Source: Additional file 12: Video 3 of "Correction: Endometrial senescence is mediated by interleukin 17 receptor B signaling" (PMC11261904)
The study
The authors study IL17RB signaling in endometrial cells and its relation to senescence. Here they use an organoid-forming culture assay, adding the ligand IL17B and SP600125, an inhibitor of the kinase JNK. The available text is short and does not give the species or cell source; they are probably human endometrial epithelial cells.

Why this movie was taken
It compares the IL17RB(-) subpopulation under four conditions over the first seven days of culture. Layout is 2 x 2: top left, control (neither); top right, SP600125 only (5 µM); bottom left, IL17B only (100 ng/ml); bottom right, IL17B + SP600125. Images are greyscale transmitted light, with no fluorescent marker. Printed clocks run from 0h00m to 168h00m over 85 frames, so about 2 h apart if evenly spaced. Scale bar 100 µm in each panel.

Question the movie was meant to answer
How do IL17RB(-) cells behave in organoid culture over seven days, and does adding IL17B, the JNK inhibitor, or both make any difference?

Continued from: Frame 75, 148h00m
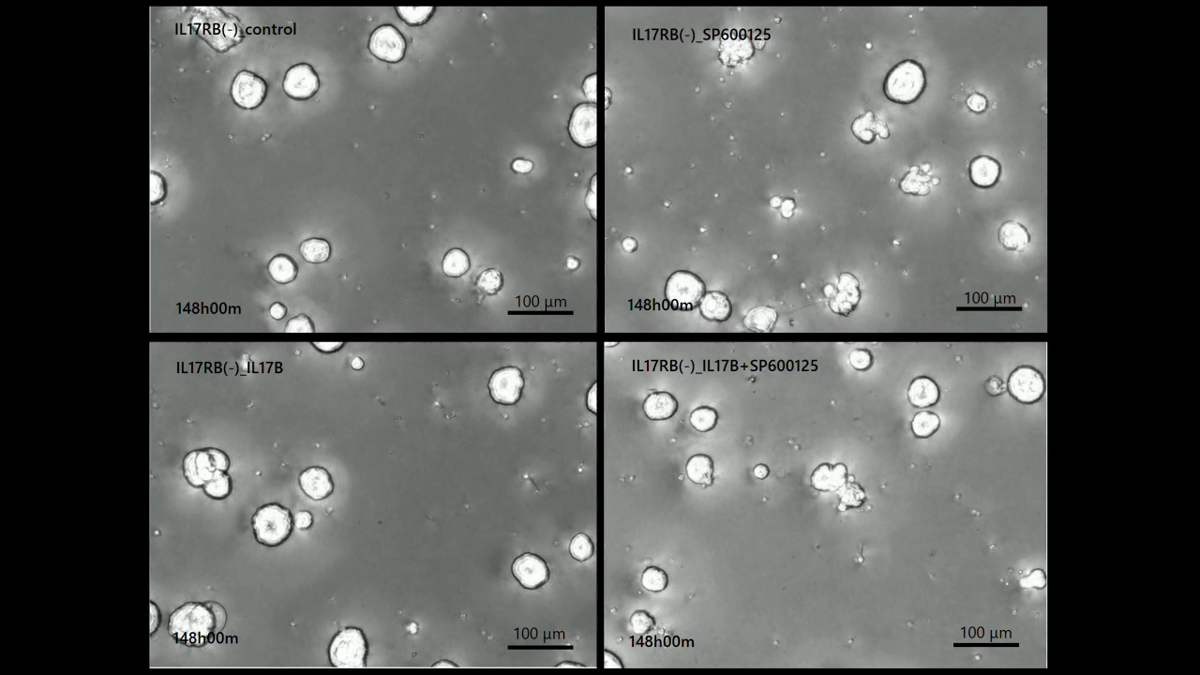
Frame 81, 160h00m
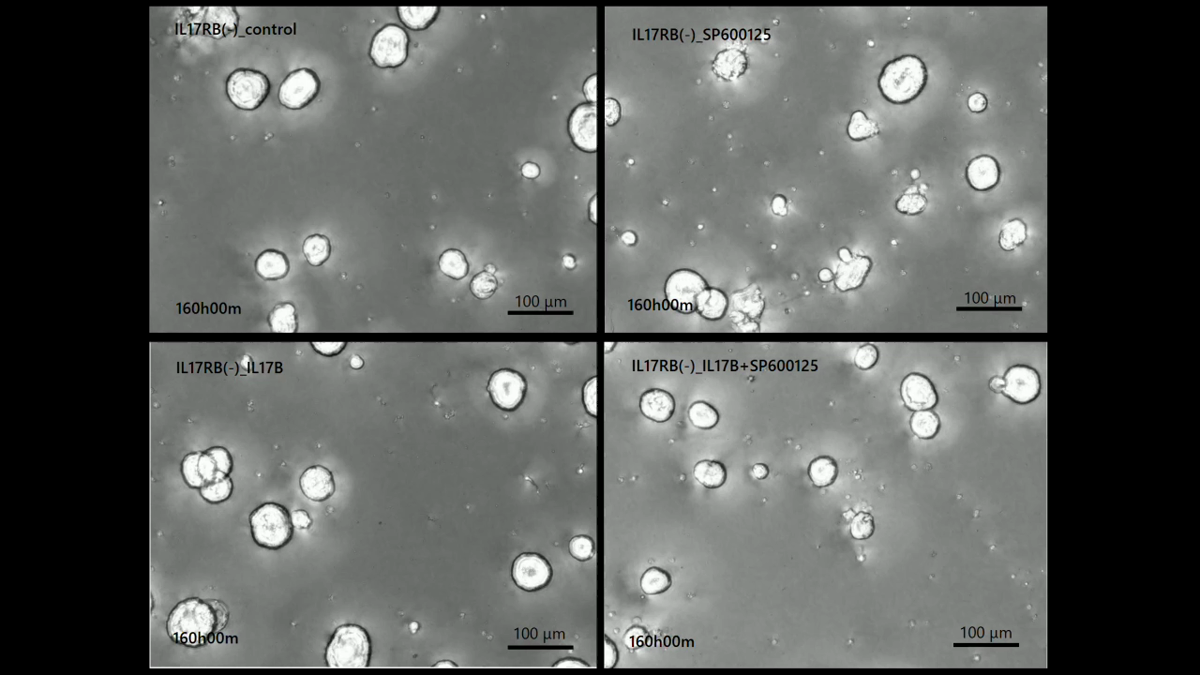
Cell-cell adhesion regains the upper hand in several IL17RB(-) bodies. With both additions, the lobed body and its ragged neighbour part by 152h and end about 100 µm apart, the first now a smooth sphere beside leftover granules. The pinched-off lobe there is broadly attached to its large sphere again from 152h.

With SP600125, one loose body tightens into an oval, leaving small round cells or fragments, and a small two-lobed body becomes a single compact one. The opposite happens near the lower edge: from 152h a body flattens into an irregular, thin-edged sheet, probably as its cells spread.

In the control, a small body meets its neighbour by 152h and only one is distinguishable at 160h, possibly a merger; another spreads at 156h, then recompacts.

With IL17B, bodies stay in place and enlarge slightly. The clear blister, still round at 154h, shrinks between 156h and 160h into a granular cap on its cluster, as if it lost its fluid. Loosening persists under SP600125 although the same inhibitor slows wound migration of rat kidney epithelial cells (PMC2762617). It also inhibits kinases other than JNK (PMC5817830), so off-target effects or field differences remain possible.

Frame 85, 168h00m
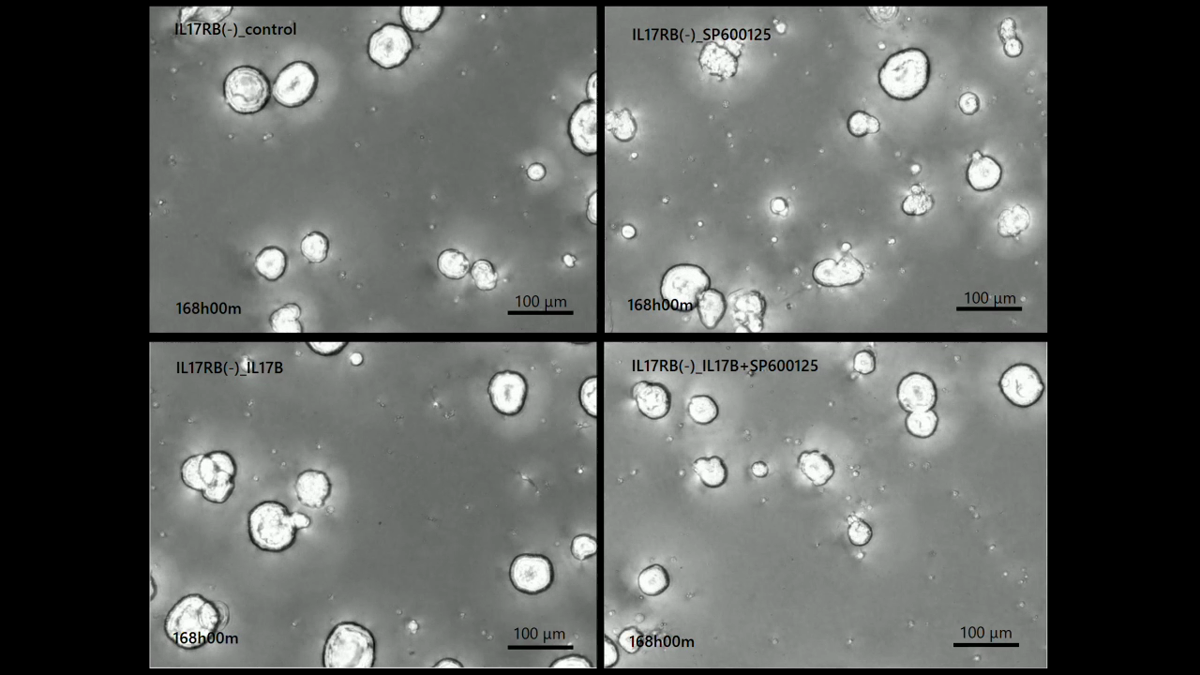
By day seven, a minority of IL17RB(-) cells in every condition has built compact bodies, the largest about 75-80 µm across from founders near 10-15 µm, while many small cells never grew.

With SP600125, a ragged body takes in its side lobe. That lobe widens from about 23 to 36 µm between 164h and 166h, too fast for division alone, so cells probably flowed across the junction. By 168h one smooth oval about 75 µm long remains. Another sphere buds out a small lobe, and the spread body stays loose. With both additions, the large sphere draws in its attached lobe between 164h and 168h, while two others turn knobbly.

With IL17B alone, a sphere joins its small neighbour through a short neck and another roughens. Bodies there still travel least: from 88h on, their median net shift is about 3 µm per 10h, against roughly 5-6 µm in the control and 8-10 µm with SP600125. Control pairs draw closer.

Rings inside some spheres could be early lumens or just lensing. Neither addition is clearly required or inhibitory. IL17B's limited effect fits receptor absence; the quieter IL17B field and the extra raggedness under SP600125 remain only suggestive without replicates.

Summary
A minority of dispersed IL17RB(-) endometrial cells built compact multicellular bodies in every condition, while most stayed small or disappeared: roughly 10-15 bodies from about 50-60 cells per field. Cells began singly, near 10-15 µm. Survivors reached about 20 µm by 22h, perhaps through recovery and cell growth. By 44-66h they formed bodies of 25-35 µm, some lobed, probably by division with adhesion between daughters. In other epithelia, such bodies polarise and open a lumen; here none was clearly resolved, though rings inside some late spheres are ambiguous.

From about 88h, growth ran alongside remodelling. Bodies loosened, crawled and compacted again, as expected if motility competes with cell-cell adhesion. In the control, two loosened bodies met at 112h and looked like a disintegrating cloud at 118h, yet the cloud regathered by 128h and spread as a moving sheet by 138h, so raggedness did not reliably mean death. Contact usually left compact neighbours distinct, but an SP600125-treated body absorbed its side lobe between 164h and 168h. The largest bodies ended at about 75-80 µm.

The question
The movie answers partly. It clearly shows that some IL17RB(-) cells grow into organoid-like bodies over seven days without IL17B and with JNK inhibitor present: compare 0h, 66h and 168h. IL17B alone does not change whether bodies form, as receptor absence predicts. Its bodies include some of the largest at 168h and move least (about 3 µm per 10h, against 5-6 µm in the control and 8-10 µm with SP600125), but this is one field. SP600125 does not block growth; several bodies look looser at 138h and 168h, but control cells also loosen at 118h and 138h. With both additions, many final bodies look smaller, yet one large body left view. One field each, unequal founders and no receptor or JNK readout prevent a firm treatment comparison or any conclusion about senescence.

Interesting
First, bodies loosen, travel and recompact, notably in the control at 118-138h. This could be reversible weakening of adhesion, with JNK inhibition perhaps increasing it. I am confident of the shape cycling, but not of the mechanism or drug effect. SP600125 also hits other kinases (PMC5817830). Live E-cadherin and actin reporters, blind scoring of replicate wells and a second JNK inhibitor would test it.

Second, touching compact bodies often stay separate, while loosened ones can mix: the IL17B cluster keeps visible internal boundaries through 168h, whereas two ragged control bodies became one mass by 118h. Basal matrix around each compact body might block fusion. I am moderately sure of the contrast, though overlap in depth could mimic contact, and two loosened SP600125 bodies at 132-136h separated again by 138h. Mixing differently labelled cells and staining laminin would test it.

Third, thin-walled clear spheres inflate and collapse. The control's grew from 18 to 52 µm by 70h and collapsed by 74h, just as all fields jumped, so plate handling may have burst it. The IL17B one inflated from a side lobe at 120-128h and shrank at 156-160h without such a jump. Brief pale spheres also appeared with SP600125 and IL17B before 22h. They could be fluid-filled blisters from ion transport or failing cells. I am fairly sure the two large ones are sealed, but unsure of their origin. Membrane and nuclear dyes, a viability dye and CFTR inhibition would distinguish these.

